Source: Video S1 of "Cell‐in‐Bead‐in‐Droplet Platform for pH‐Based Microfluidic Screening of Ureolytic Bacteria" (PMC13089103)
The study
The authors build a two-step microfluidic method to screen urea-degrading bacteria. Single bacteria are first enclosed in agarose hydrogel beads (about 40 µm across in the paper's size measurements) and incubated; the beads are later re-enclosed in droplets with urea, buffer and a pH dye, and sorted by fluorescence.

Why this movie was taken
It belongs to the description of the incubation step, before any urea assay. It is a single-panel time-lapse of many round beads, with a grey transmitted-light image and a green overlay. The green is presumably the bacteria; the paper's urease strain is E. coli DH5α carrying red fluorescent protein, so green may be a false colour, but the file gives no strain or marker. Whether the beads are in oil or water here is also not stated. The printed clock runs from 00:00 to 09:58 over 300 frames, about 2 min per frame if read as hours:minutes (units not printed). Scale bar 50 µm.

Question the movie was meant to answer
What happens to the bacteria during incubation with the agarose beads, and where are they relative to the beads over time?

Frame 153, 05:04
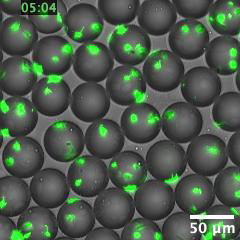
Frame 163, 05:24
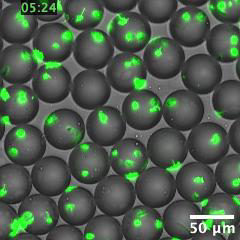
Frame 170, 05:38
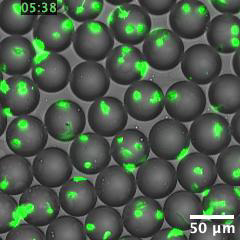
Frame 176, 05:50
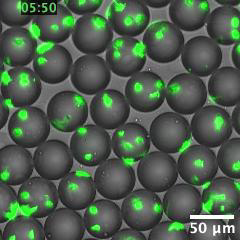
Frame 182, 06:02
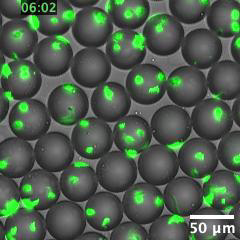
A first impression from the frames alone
Colonies slow and stop growing at about the same time whatever their number per bead. The earlier per-bead measurements show signal rising about sixfold from 01:16 to 02:32, then about threefold, 1.6-fold and 1.4-fold in successive intervals, with no net gain after about 06:15. Beads with one patch and beads with four level off at similar times but at different totals. A private nutrient ration per bead should stop crowded beads first and let sparse beads catch up. A shared signal such as oxygen, acid or common medium fits better, or a limit acting on each colony separately, such as gel pressure. For the screen, final biomass would then depend on founder number, which would confound a per-bead urease readout. Display saturation and single-plane viewing could hide packing or growth in depth.

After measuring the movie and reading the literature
Bacterial colonies in separate beads stop growing together
In this movie 16 of 18 gel beads with visible bacteria showed no further growth after about six hours, but too few crowded beads could be followed to say whether crowding changes the stopping time or what causes the stop.

What could not be shown comes first. The claim that colonies stop at the same time whatever their number needs beads with known and widely different founder numbers. This movie does not supply them: of 12 beads that could be fitted, 11 show one or two patches and one shows four, in a single optical plane. A simulated private food ration would move the stop by only about 28 min for a two-fold load, while the comparison can exclude shifts above about 26 min at best. A rough founder proxy, early signal, even leans toward private rations: richer beads stop sooner (rho -0.60, n=8, p=0.12).

What is seen is firm. Beads were followed individually because the view drifts by more than its own height. Patch area rose 4.7-fold from 02:32 to 03:48, then 1.7-fold, 1.3-fold, and was flat after 06:16. Before the stop, 12 of 15 beads were growing; afterwards 2 of 18 were, and in the last period 0 of 11 grew faster than 0.1 per hour. Ten of 12 fitted stops lie within 340-385 min; two beads, at least one of them rotating, gave 240 and 272. Curves that never stop would give about 453. Thresholds, saturation, rim margin and focus do not explain it, though reporter shut-off cannot be excluded and green outside the beads rises a little later.

The cause is untested. The supplement's caption places the beads in droplets with an oil-water interface, which rules out a common liquid medium. Gas-borne limits remain possible, since ammonia and pH-changing molecules cross fluorinated oil between droplets, and the authors took care over oxygen in tubes. Their tube-incubated beads keep gaining cells to 15 h, so an early stop under the microscope may reflect the chamber, or the GFP strain. Private rations fit about as well, although plateau totals differ five-fold. Light damage is unlikely but not excluded, as late-entering beads were equally flat.

E. coli in separate droplets reaching stationary phase near-simultaneously is already published. The source paper plots a later mean plateau and does not mention a six-hour stop in the passages read. What remains is a small caution: this movie should not be taken as the time course behind Fig 2E. The warning that final mass depends on founder number is not supported at these counts. Z-stacks with counted founders, with and without oxygenated oil, would decide.

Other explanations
1. Private ration per bead (35%). For: each bead is a separate aqueous compartment; beads with more early signal tend to stop sooner (rho -0.60, n=8, p=0.12); with realistic slowing a two-fold load moves the stop only about 28 min, near the 26-min bound. Against: plateau totals are unequal (55-298 px) and do not converge, though one optical plane misses unknown mass, and patch number shows no consistent effect.
2. Limit on each colony, or what one plane can show: gel pressure, colony diffusion, growth out of plane (12%). For: totals lean up with patch number (p=0.08). Against: it predicts stops at similar colony size, whereas mean area per patch (bead area divided by patch count, colonies not segmented singly) spans 48-202 px.
3. Light damage from repeated scans (8%). Against: late-entering beads (n=9) are as flat as early ones (n=8), -0.009 against 0.003/h over frames 200-245. Weak, since the scanned area may exceed the display.
4. Display, reporter or focus effect with no growth stop (5%). Against: a check checks. Reporter shut-off was not testable.

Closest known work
Nearest, PMC13734601 (opened): E. coli in LB in double-emulsion droplets; most of 299 droplets follow a common sigmoid and growth rates converge to zero, with Poisson loading; the top loading third grows more slowly. Same: near-aligned stop across separate compartments. Differs: liquid cores with an outer aqueous phase that allows nutrient exchange; stop time against load not tested in passages read. Left as new: only the same pattern for gel-bead colonies in oil, n=12-18 beads.
PMC11365936 (opened): 1-3 founders per picolitre droplet, constant-sum yields on one substrate; supports a private ration. Pseudomonas.
PMC6990587 (opened): pH-mediating molecules pass between HFE-7500 droplets within minutes; earlier oxygenation work cited.
PMC7697390 (opened): ammonia crosses between E. coli LB droplets in fluorinated oil; no growth stop tested.
PMC13170335 (opened): aggregated agarose microdroplets in mineral oil exchange solutes.
PMC12541401, PMC4208374: abstracts only. PMC6505559 could not be opened.

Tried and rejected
Whole-frame totals: rejected, full field turnover. Saturation, threshold, defocus, rim escape, duplicate frames: none explains the plateau. Outside-bead green rises from about 0.054 to 0.08 of free area between frames 153 and 227, so some escaped growth after the in-bead stop cannot be excluded; it is confounded by turnover. Bead haze does not rise. My first report said that only area fits had outliers; in fact intensity fits also have two (240 and 272 min), and area fits three (240, 272, 464). It also said a strict ration was disfavoured by timing; the simulation in a check shows that test lacks power, so this was withdrawn. Searches for stop time against founder number in gel beads found no matching test.

